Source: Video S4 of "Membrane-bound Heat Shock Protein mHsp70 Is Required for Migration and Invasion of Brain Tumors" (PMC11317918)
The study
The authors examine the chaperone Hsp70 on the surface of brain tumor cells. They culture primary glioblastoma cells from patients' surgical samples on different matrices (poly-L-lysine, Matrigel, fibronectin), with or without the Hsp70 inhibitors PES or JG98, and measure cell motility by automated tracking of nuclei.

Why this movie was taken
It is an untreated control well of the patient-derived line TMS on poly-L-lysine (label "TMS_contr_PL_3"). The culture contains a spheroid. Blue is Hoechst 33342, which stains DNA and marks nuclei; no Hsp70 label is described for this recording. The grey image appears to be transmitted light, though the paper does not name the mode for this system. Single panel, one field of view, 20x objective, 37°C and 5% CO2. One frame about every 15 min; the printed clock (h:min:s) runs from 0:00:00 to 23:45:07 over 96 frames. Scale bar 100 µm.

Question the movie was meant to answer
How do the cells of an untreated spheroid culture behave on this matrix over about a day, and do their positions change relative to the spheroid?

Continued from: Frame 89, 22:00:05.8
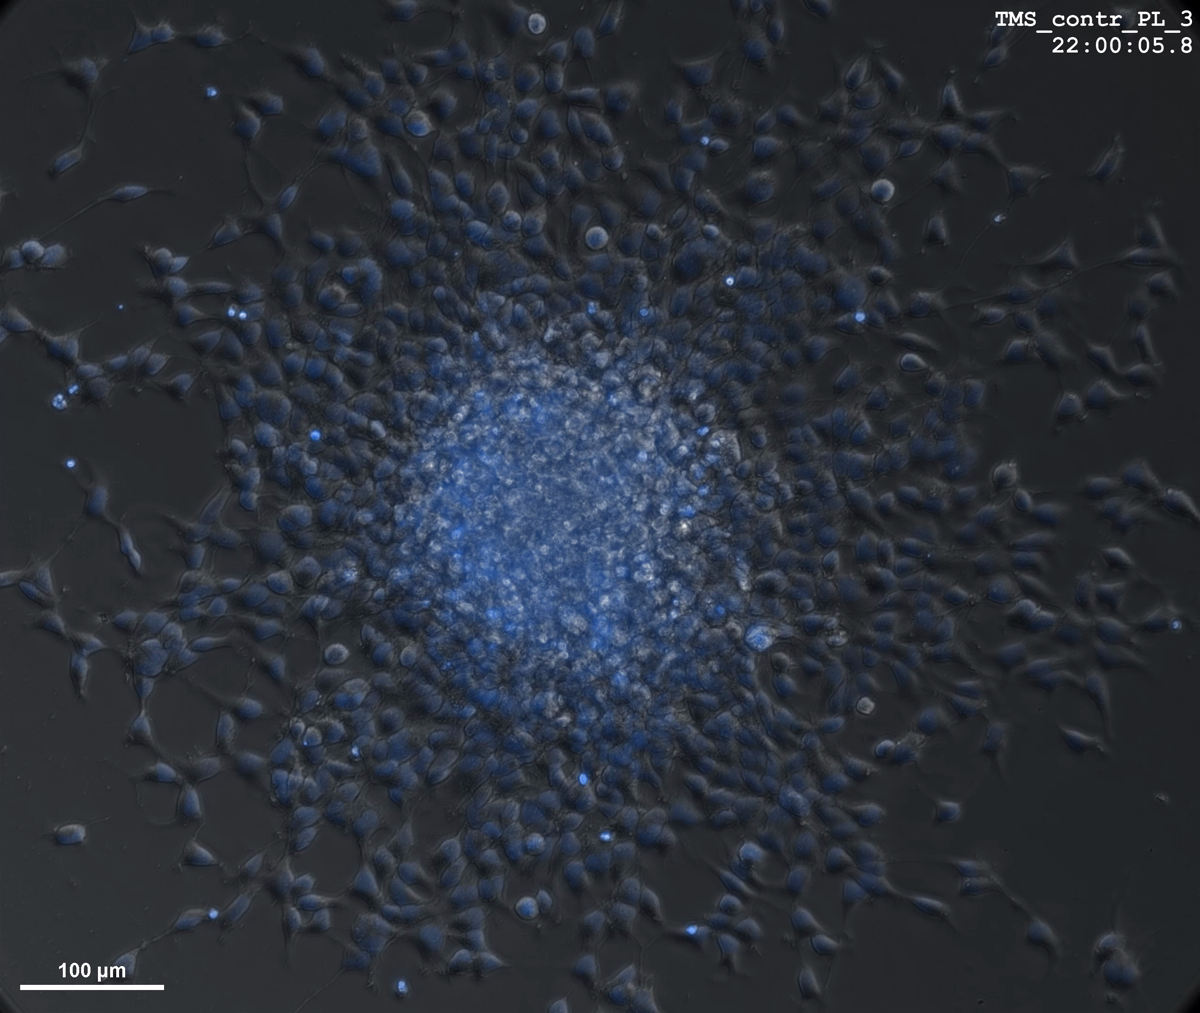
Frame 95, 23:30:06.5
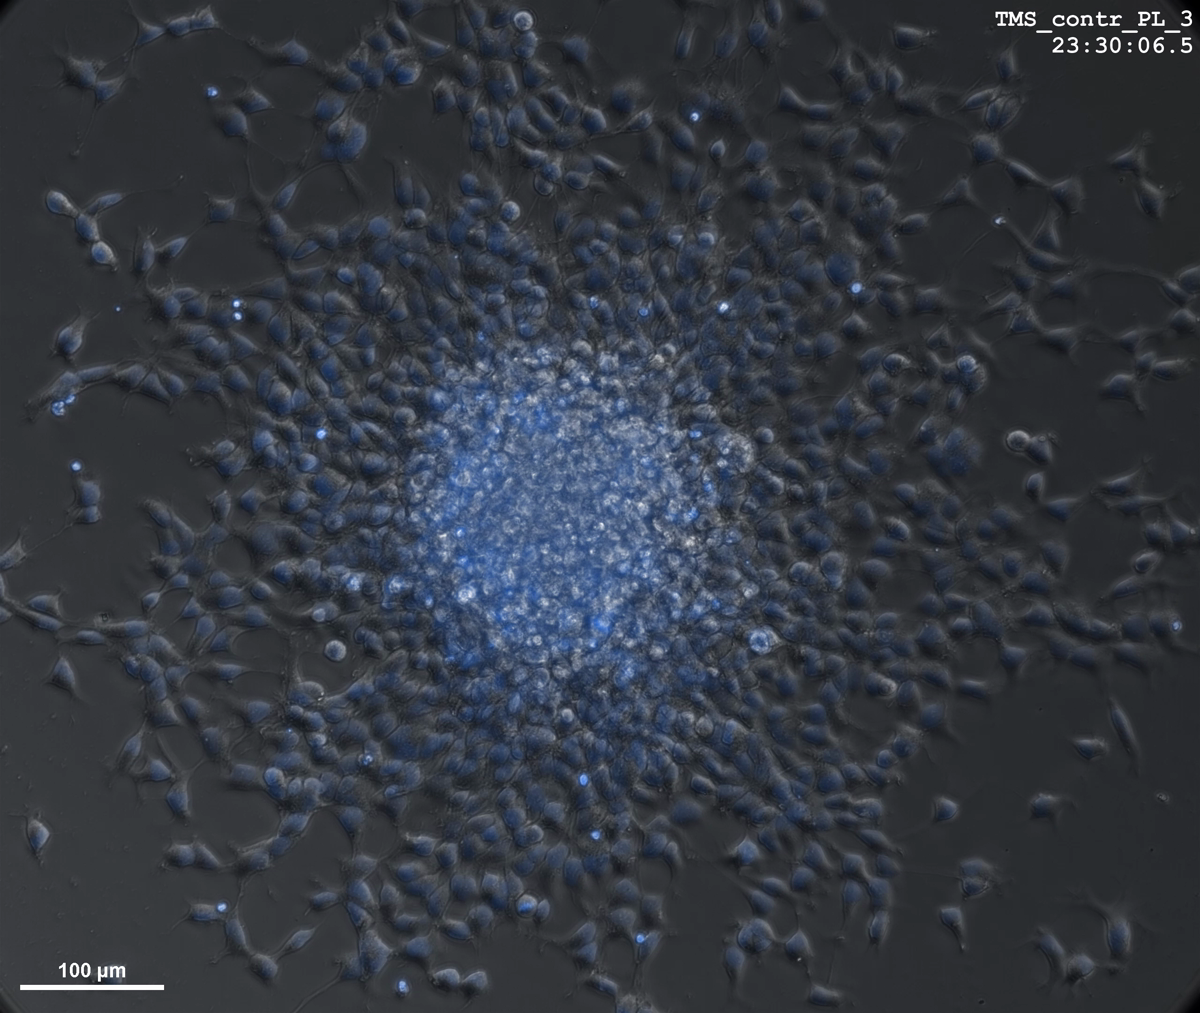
The colony is still dispersing by stop-and-go migration as contacts turn over, and the core keeps roughly its extent. At the upper left, rounded strays first hold position, then move about 45 µm back toward the ring and join others in a small branched cluster. The isolated lower-left cell instead moves about 25 µm further out and re-forms a spindle, so its rounding was reversible. Strays at the left now form a long file to the ring, and the upper-right arc draws into a linked chain. The lower-right file breaks up, and the upper-left ring thins to expose bare substrate.

Three persistently round cells divide together at 22:45: those at the upper right, above the core and in the lower ring, after roughly 4.5, 2 and 3 hours rounded. Their paired daughters then begin to flatten, so these were slow mitoses. A second lower-ring cell and the lower-left one remain round, and another rounds at the right by 22:45.

After nearly a day, cells have changed position relative to the spheroid, mostly outward but with frequent reversals. About twice as many nuclei now lie outside the core as at the start, and those more than 300 µm from its centre have risen from about ten to about 170. Division contributes, but the near-constant core extent does not exclude cells leaving the core as well.

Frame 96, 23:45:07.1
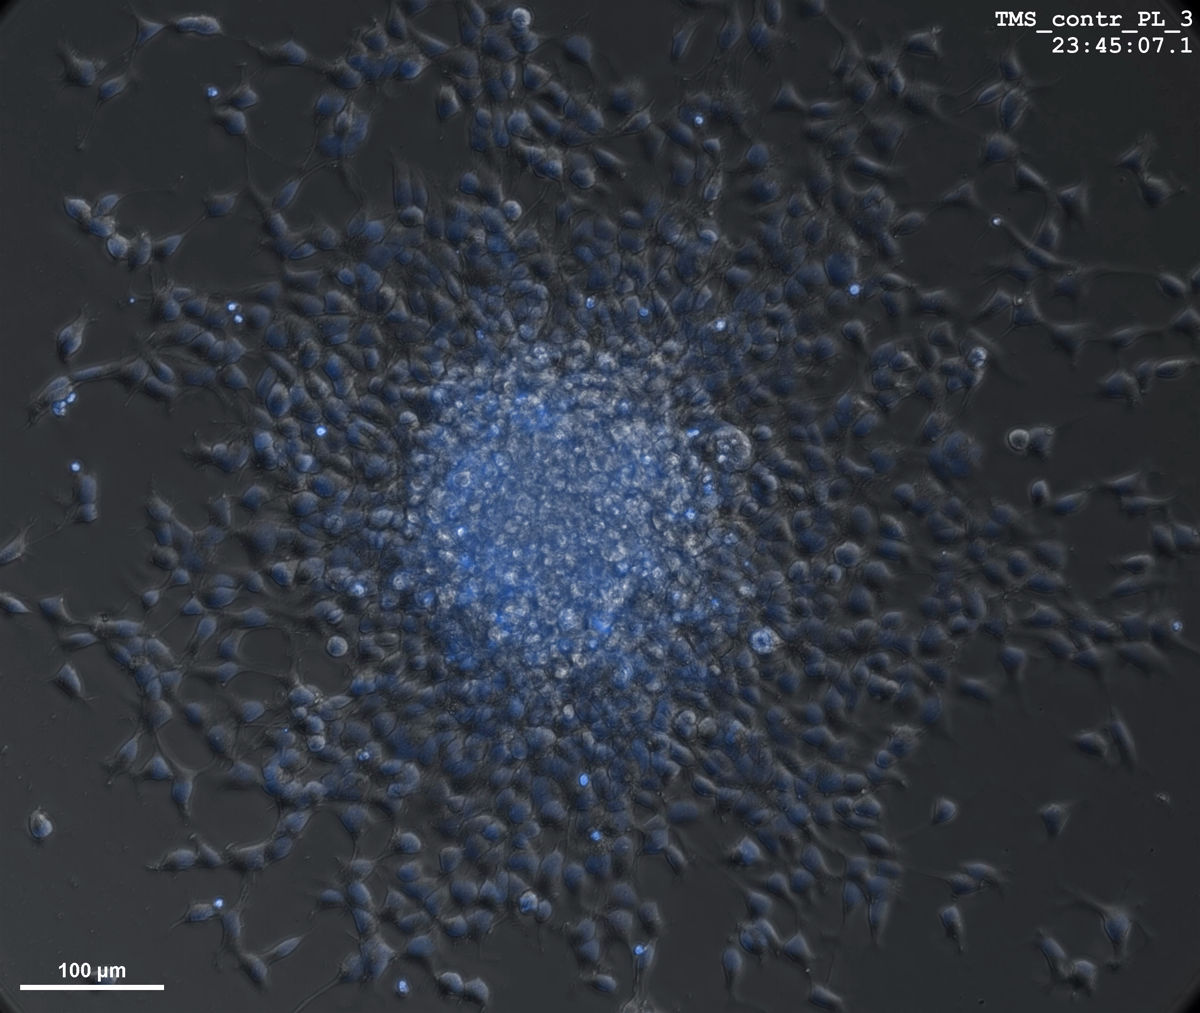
The colony ends the day still exchanging contacts, with the core keeping its extent. At the upper left, the branched cluster of strays moves another 12–15 µm toward the ring and closes up with two neighbouring cells. They now form a continuous chain, with a process reaching a further cell, so outward migrants can be regathered, probably by contraction and mutual adhesion.

The isolated lower-left cell, a spindle 15 minutes ago, becomes rounder and shifts only about 7 µm, mostly sideways along the rim. Its spread state was therefore brief, and it cycles between shapes without neighbours. The round cell in the lower-left ring stays round and undivided, as does the one at the right rim.

A roughly 30 µm rounded structure at the core's right margin looks sharper, perhaps a swollen cell or small cluster, though focus also changed.

The recording thus shows untreated cells leaving the spheroid's surroundings with net outward spread, but through reversible contacts and frequent returns. It cannot show whether Hsp70 drives this without the inhibitor-treated wells.

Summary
Glioblastoma cells in this culture balance mutual adhesion in a multilayered core against traction on the substrate, which probably draws the surrounding sheet outward, while ring cells also divide. At 0:00 the core was about 250 µm across within a colony of roughly 550 µm. In the first 75 minutes, rim cells probed and shifted without net dispersal. By 4:15 cells had separated onto open substrate, and six ring cells had rounded and split into daughters. Between 5:15 and 10:15, cells advanced in steps, paused, reversed and rejoined neighbours, while chains formed and extended.

From 11:30 chains broke and re-formed, and by 14:30 cells had reached stationary condensed nuclei that marked once-empty substrate. A further wave of divisions ran from 14:30 to 16:00, and others followed to 22:45. By 17:00 a whole group lay across a bare gap from the left rim. It began reconnecting at 18:45. By 23:45 the ring had loosened into shifting files and clusters, some cells having left the field, while the core kept roughly its extent. Protrusion, adhesion and contraction cycles probably drive these steps, but no cytoskeletal or adhesion marker was imaged.

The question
The movie answers partly. Cells around the spheroid clearly change position relative to it: they spread outward, unevenly and with returns. Comparing 0:00 with 4:15, 17:00 and 23:45 shows this best, because cells reach substrate and fixed condensed spots that were previously bare. Nuclei outside the core roughly double, from about 255 to 485, and those over 300 µm from its centre rise from about ten to 170. The frames at 8:15, 10:15 and 23:45 show retreats and regathering.

Exit from the core itself is not resolved, because stacked cells and focus changes hide individuals. In a tracked sister well on the same matrix (Video S5), the software also outlines the core as one object. Just over 20 divisions are resolved in the ring, far fewer than the nuclei gained, so either many were missed or core cells flattened outward. Cells lost at the field's edge also bias any tracking. One untreated well cannot show whether Hsp70 or poly-L-lysine causes this behaviour.

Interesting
1. The core holds its extent to within about 10% while the colony expands and outside nuclei double. Its Hoechst signal rises two- to threefold and fills in from the margin, the centre matching the margin by about 14:30, which fits slow dye penetration. Proliferation might replace departing cells. Confidence is high for extent, moderate for penetration, low for cell balance. Confocal tracking of sparsely labelled core cells, with EdU and a death marker, would test this.

2. Most ring cells followed through a rounded phase divided, but the phase lasted from about an hour to 7.5 hours, and no division was resolved between about 7:15 and 14:30. Strong illumination prolongs mitosis in other human cells (PMC10620154), and Hoechst at about 57 nM or more slows proliferation (PMC11468280), so imaging stress may delay these cells. A few rounded rim cells instead travelled or respread undivided, favouring weak adhesion. Confidence is high that late divisions occur, low for the cause. An H2B reporter with dye-free and low-light controls would separate these.

3. Long processes, about 65–80 µm, link strays. Many are lost or remade, but one at the upper left lasts from about 4:45 to at least 14:30. They may be retraction fibres, or related to the tumour microtubes known in other glioblastomas. Membrane Hsp70 has been reported in much thinner tunnelling nanotubes (PMC6363613), which this imaging could not resolve. Confidence in turnover is moderate, since focus can hide strands. Membrane, actin and Hsp70 labels, calcium imaging and laser cutting would test whether they carry signals or tension.

